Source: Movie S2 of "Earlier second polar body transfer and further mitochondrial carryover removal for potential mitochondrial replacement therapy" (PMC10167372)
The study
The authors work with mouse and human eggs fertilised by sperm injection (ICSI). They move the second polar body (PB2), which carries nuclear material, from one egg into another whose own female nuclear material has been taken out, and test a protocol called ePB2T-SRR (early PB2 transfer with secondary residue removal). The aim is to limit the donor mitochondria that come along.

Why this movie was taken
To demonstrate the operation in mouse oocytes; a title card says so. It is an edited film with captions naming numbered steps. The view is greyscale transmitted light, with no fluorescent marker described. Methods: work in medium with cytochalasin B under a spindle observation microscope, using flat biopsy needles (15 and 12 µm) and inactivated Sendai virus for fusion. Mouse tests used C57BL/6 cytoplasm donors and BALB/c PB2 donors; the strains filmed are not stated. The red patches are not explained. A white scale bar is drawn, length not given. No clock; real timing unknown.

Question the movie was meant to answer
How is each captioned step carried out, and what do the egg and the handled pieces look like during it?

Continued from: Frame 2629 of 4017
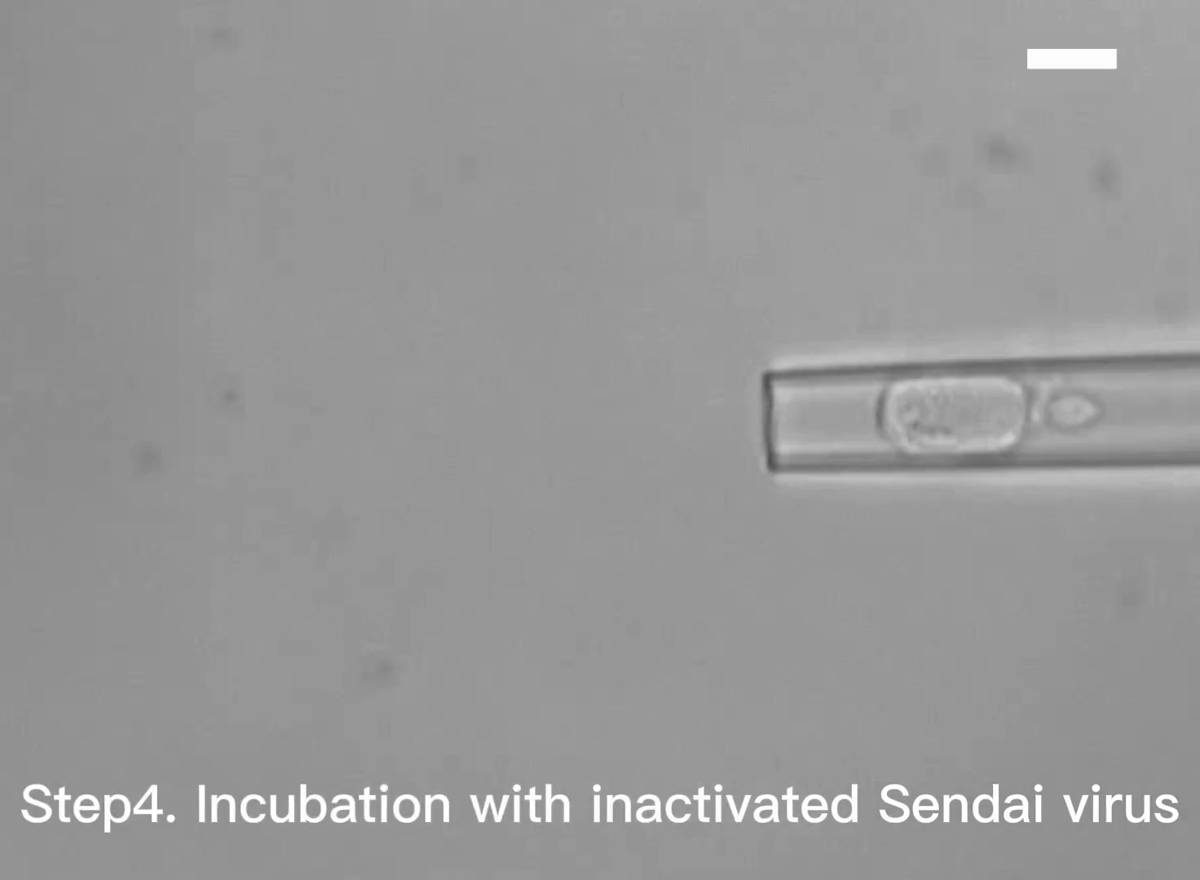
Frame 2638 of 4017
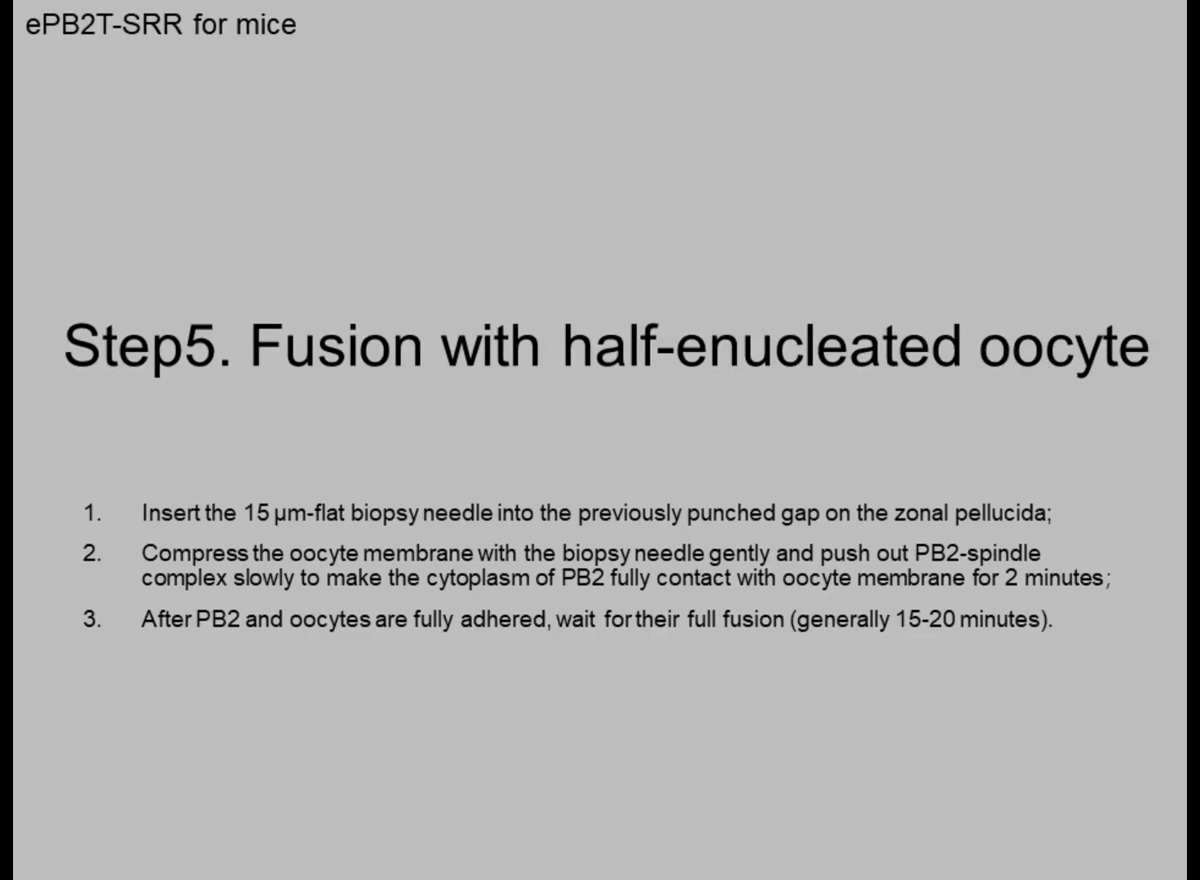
PB2 does not visibly change in its last live frames: it stays two-lobed and intact in the needle, primed cap toward the mouth, before the film fades to a card. No contact or fusion has been seen.

The card names the recipient as a "half-enucleated" egg, probably one that has lost its female chromatin but kept the sperm's, so PB2 would restore a two-parent genome. PB2 is to go through the existing zona gap and be pressed on the egg membrane for 2 minutes, with full fusion generally taking 15–20 minutes.

Those two times fit Sendai virus's known chemistry. HN holds the membranes together quickly, then F protein, which works at neutral pH, merges their lipids and opens pores that must widen. Cytochalasin B, if present, may ease widening by weakening cortical actin. Fusion would also let donor mitochondria in, so whether the small lobe is absorbed or trimmed remains open.

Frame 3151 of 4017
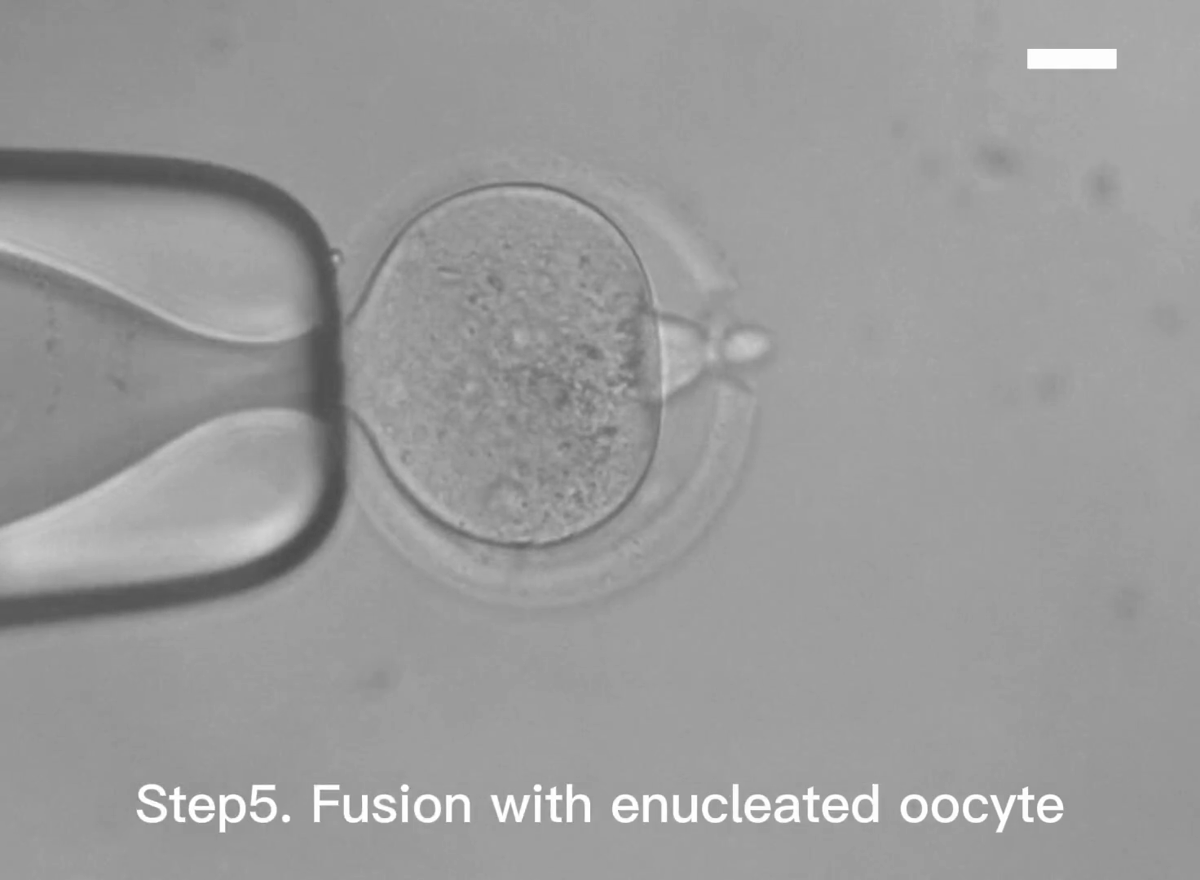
PB2 is now stuck to the recipient egg, but the two cells have probably not yet fused. The needle passes through the zona gap and pushes the egg membrane into a deep dent without visible leakage. PB2 is then eased forward until its large lobe is flattened into the dent, with only the small lobe clearly visible behind it, and is held there. A cut hides whether this lasted the captioned 2 minutes.

When the needle withdraws, the dent springs outward and PB2 moves with it, its large lobe now a broad-based cone on the egg. HN-bearing virus probably bridges the membranes, although the zona gap may also help to hold PB2. A sharp boundary still crosses the contact, so no wide opening between the cytoplasms is apparent; tiny fusion pores would be invisible.

The narrow junction sits in the gap, leaving the small lobe outside the zona. That supports the one-sided priming strategy and keeps the lobe accessible for residue removal.

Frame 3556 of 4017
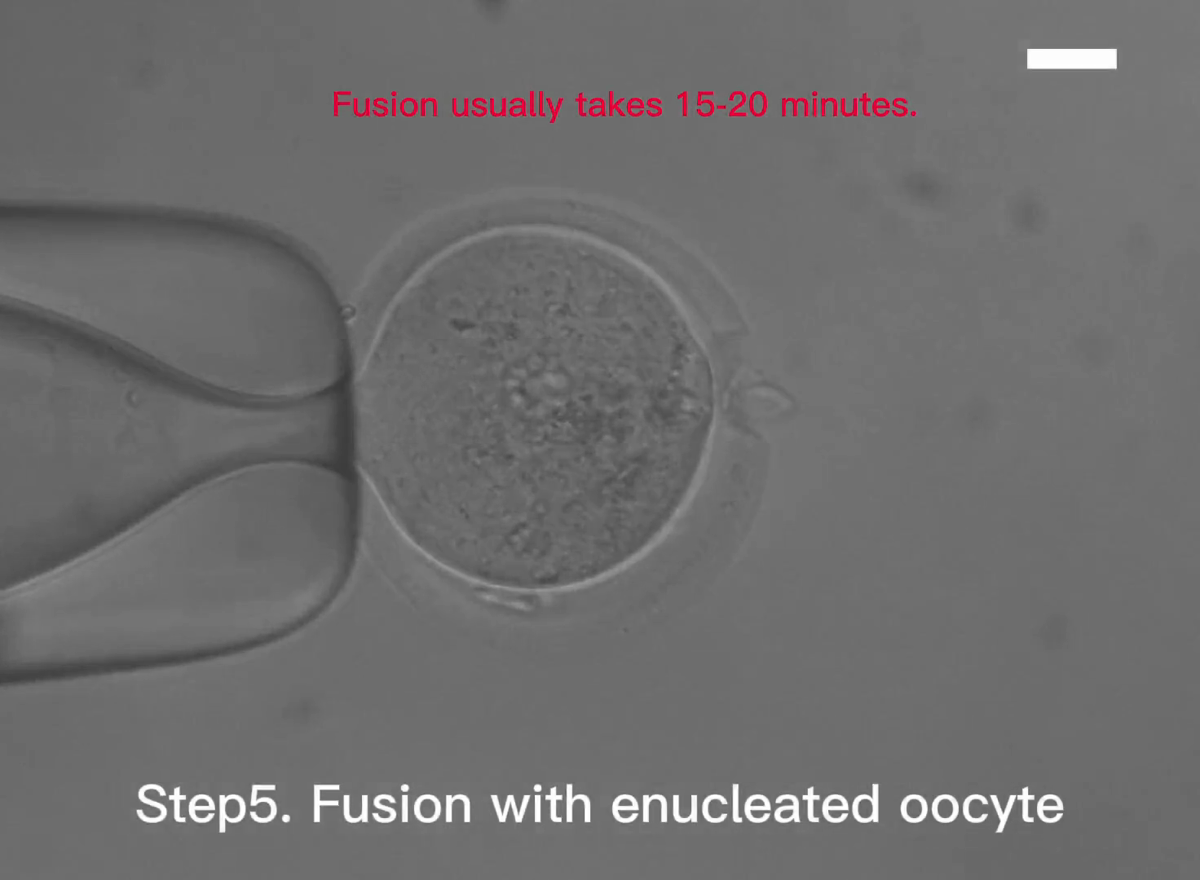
The egg has now taken in PB2's large lobe, leaving the small lobe outside the zona. The remaining dent first relaxes as the egg rounds up, while the cone and its boundary persist. The cone then sinks into the egg's outline and disappears, leaving a smooth margin with no visible leakage. Attachment is therefore followed by probable membrane fusion. Viral F protein would open pores that widen until the egg's larger, taut membrane absorbs PB2's. Refocusing alters the contrast, but would not explain the missing cone. Grainy material beneath the contact may be delivered cytoplasm, although egg granules were already there.

Delivery of PB2's genome is implied, but its chromatin is not visible, and any mitochondria in the large lobe would enter with it. The small lobe moves slightly inward and looks broader and fainter, but is not absorbed, probably because the narrow junction resists flow. Whether a thread still joins it to the egg is unclear. This supports one-sided priming and leaves a residue to trim. The captioned 15–20 minutes cannot be checked.

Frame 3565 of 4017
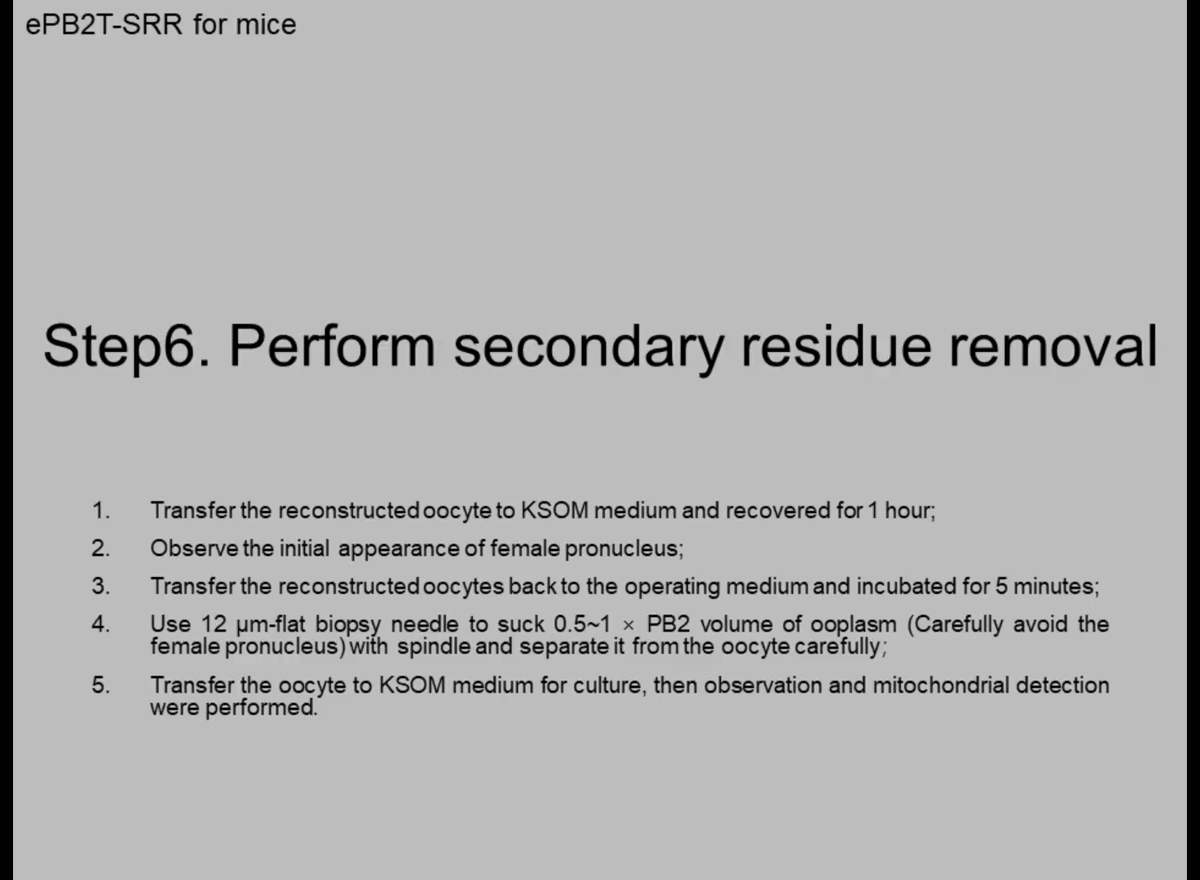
The reconstructed egg has not visibly advanced: its last live view is followed by a card, so no pronucleus or residue removal has been seen. The card corrects my picture of the residue as mainly the small outer lobe. The planned target is 0.5–1 PB2 volume of egg cytoplasm "with spindle", although the lobe could still be part of it.

The planned hour in KSOM culture medium probably lets the cortical actin recover from cytochalasin B while PB2's chromatin decondenses and gains a nuclear envelope. In mouse eggs generally, falling CDK1 and later MAPK activity allow this. A pronucleus beginning to appear gives the operator a structure to avoid, so spindle remnant can be removed without the genome. Donor mitochondria probably remain clustered near that remnant, making an early cut useful before they disperse. Five minutes back in operating medium probably softens the cortex again. The card's later mitochondrial detection is what would test the clearance.

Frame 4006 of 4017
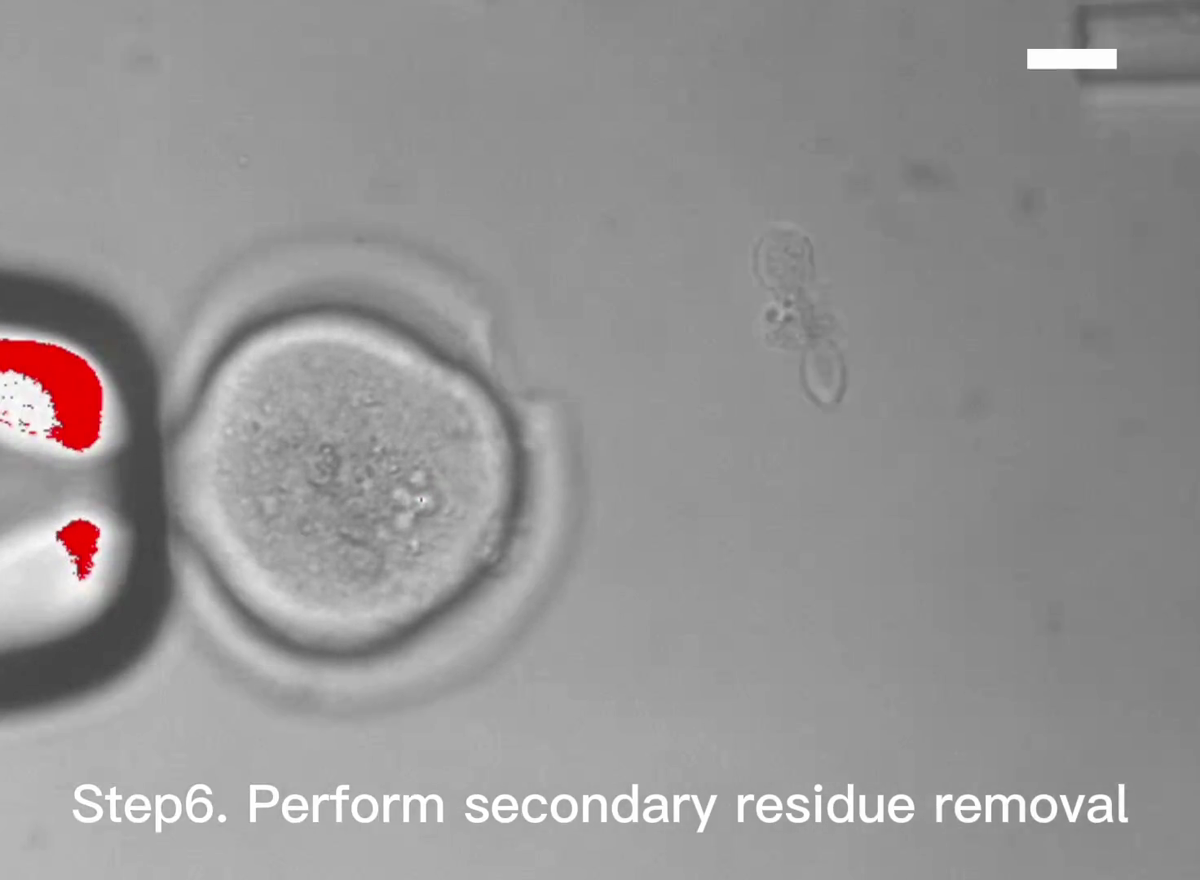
The reconstructed egg has now lost its PB2 residue and stays intact, with its transferred genome presumably left inside. The small lobe persists outside the zona at the captioned hour after fusion, joined by a narrow stalk, so the junction resisted absorption throughout. The needle takes in the lobe and dents the egg around the stalk. A plug of granular egg cytoplasm then slides into the bore behind the lobe, so the removal deliberately takes cytoplasm from where PB2 entered, as the card planned. As the needle pulls away, the cortex rises to a point at the zona gap, showing a load-bearing link, before it parts and springs back smooth without visible leakage. Cytochalasin B probably permits that stretch and resealing.

The freed residue has a smooth oval lobe, a beaded middle and a rounded, granular lobe, which is the egg cytoplasm drawn in last. The old lobe was therefore the handle and part of the target. Tough midzone microtubules could explain the stalk, but no spindle is resolved.

Several ring-like bodies remain in the egg; one may be the early female pronucleus, but vesicles look similar. Mitochondrial clearance cannot be seen.

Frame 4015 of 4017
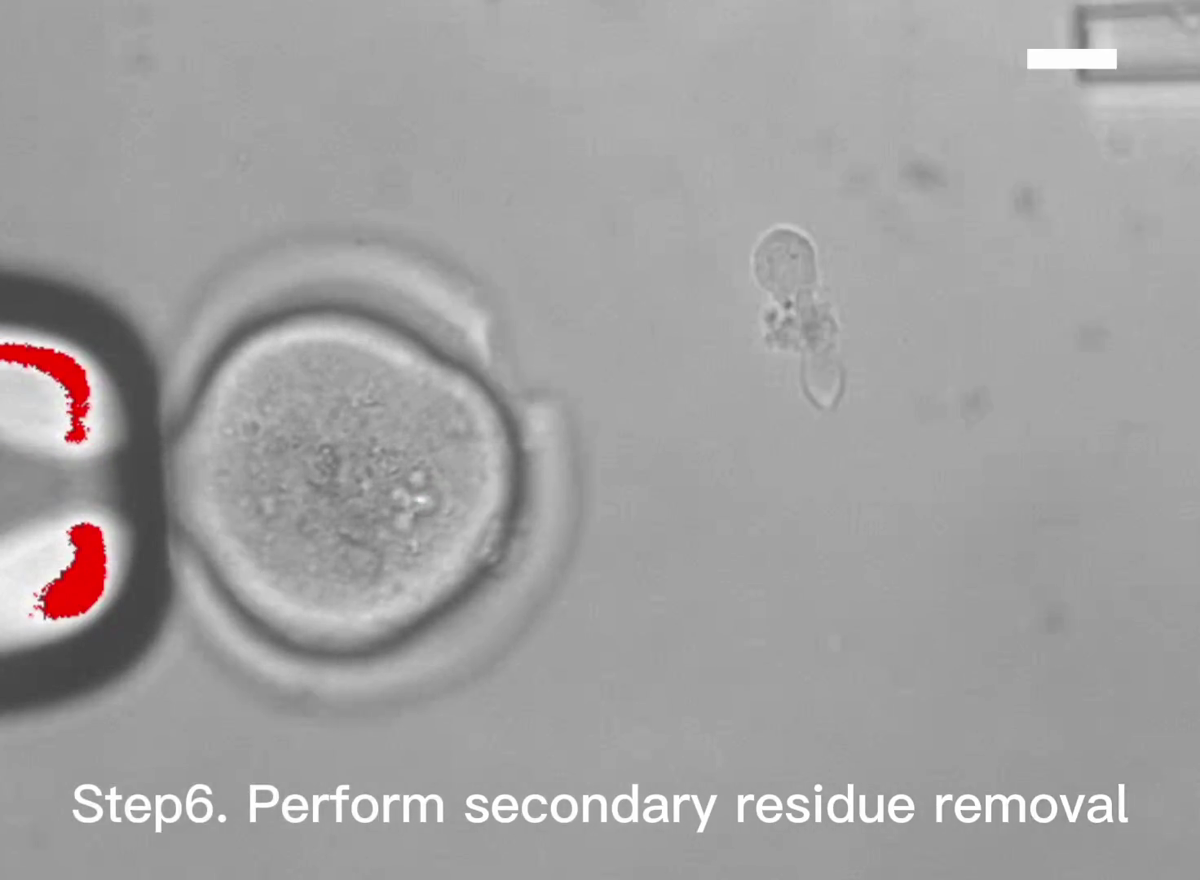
The reconstructed egg stays stable after losing its residue: its margin keeps the same smooth, slightly angular shape, with no swelling or leakage. This fits a resealed membrane and a cortex still slow to round up, though the interval is too brief to show survival. The ring-like bodies keep their places, and none has become a clear pronucleus.

The residue also holds together, its two lobes joined through the beaded middle. With the refocused view, a narrow strand appears to run beside the beads between the lobes. It could be spindle midzone or simply folded membrane. The rounded lobe remains finely granular, as expected for the egg cytoplasm that was drawn into the needle.

That lobe is about a fifth of the egg's diameter, so if roughly spherical it is under 1% of its volume, a small loss. It is also only about a fifth of the volume of PB2's large lobe, less than the planned 0.5–1, although the beaded stretch adds to it. Whether it carries most donor mitochondria, and whether PB2's genome stayed behind, needs the later assays.

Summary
The method exploits meiosis: PB2 carries a haploid maternal genome in very little cytoplasm. There is no clock, so times are frame numbers. The egg is drawn partly into the pipette and punctured; its cytoplasm is sucked into the needle and returned, leaving a dark body that is probably the sperm head, and it reseals (226–640). After a cut, an egg bearing PB2 gives up PB2 and the PPN, probably its own forming nucleus, as one dumbbell, then closes smoothly (by 1648). Drag during repeated sweeps pulls off the PPN (by 1846), and PB2's severed end rounds into a small lobe (by 2017). PB2's other end is exposed to medium presumably containing virus (by 2548), then pressed onto a recipient egg (by 3151). The large lobe sinks into the egg, implying fusion, while the small lobe stays outside the zona (by 3556). That lobe later serves as a handle: egg cytoplasm follows it into the needle, and the cortex is raised to a point before the residue parts (by 4006). Cytochalasin B probably lets the cortex stretch and reseal throughout. The egg stays intact to the end (4015).

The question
Partly answered. The handling and the look of egg and pieces are clear for the PPN pull (1648–1846), PB2's one-sided exposure (2035–2548), pressing and absorption (2638–3556) and residue removal (3565–4015). ICSI shows puncture, aspiration, return and recovery (307–631); the body left behind is probably, not certainly, the sperm. PB2–PPN extraction is shown (640–1648); the making of the half-enucleated recipient was not identified separately. Several things remain unseen here: chromatin, spindle, bound virus, fusion pores and mitochondria. The 40 s, 2 min, 15–20 min and 1 h periods are captions only; parts of the virus and pressing holds are still pictures (2493–2542, 3039–3067), and cuts may change eggs. The film shows technique, not efficiency, mitochondrial clearance or embryo development.

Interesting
1. The narrow junction keeps the small lobe outside while the large lobe is absorbed (3151–3556), and it still bears load at removal. It already separates the lobes in open medium (2017–2115), so the zona gap cannot be its only cause; a stable midzone or a sealed membrane neck could be. A remnant also stays outside after fusion in the paper's human film (Movie S3). Persistence is clear, cause uncertain. Test: image tubulin and a diffusible dye, with nocodazole or a wider gap.

2. The residue takes out a plug of egg cytoplasm behind the old lobe (3823–4006). In another egg, the paper's labelled Movie S1 shows an outer lobe, relatively larger than this one, holding most of the carried mitochondrial signal, with the rest clustered inside the egg near the female chromatin up to 80 min. Cutting there could therefore remove donor mitochondria, but sits close to the genome. Contents in this egg are unknown. Test: label donor mitochondria and chromatin, then genotype residue and egg.

3. After ICSI, cytoplasm flows back quickly but one side stays flattened (631–640). The cortex or zona may relax more slowly than cytoplasm flows. Moderate confidence, from one egg. Test: measure recovery with and without the zona, and with actin perturbed, and compare survival.

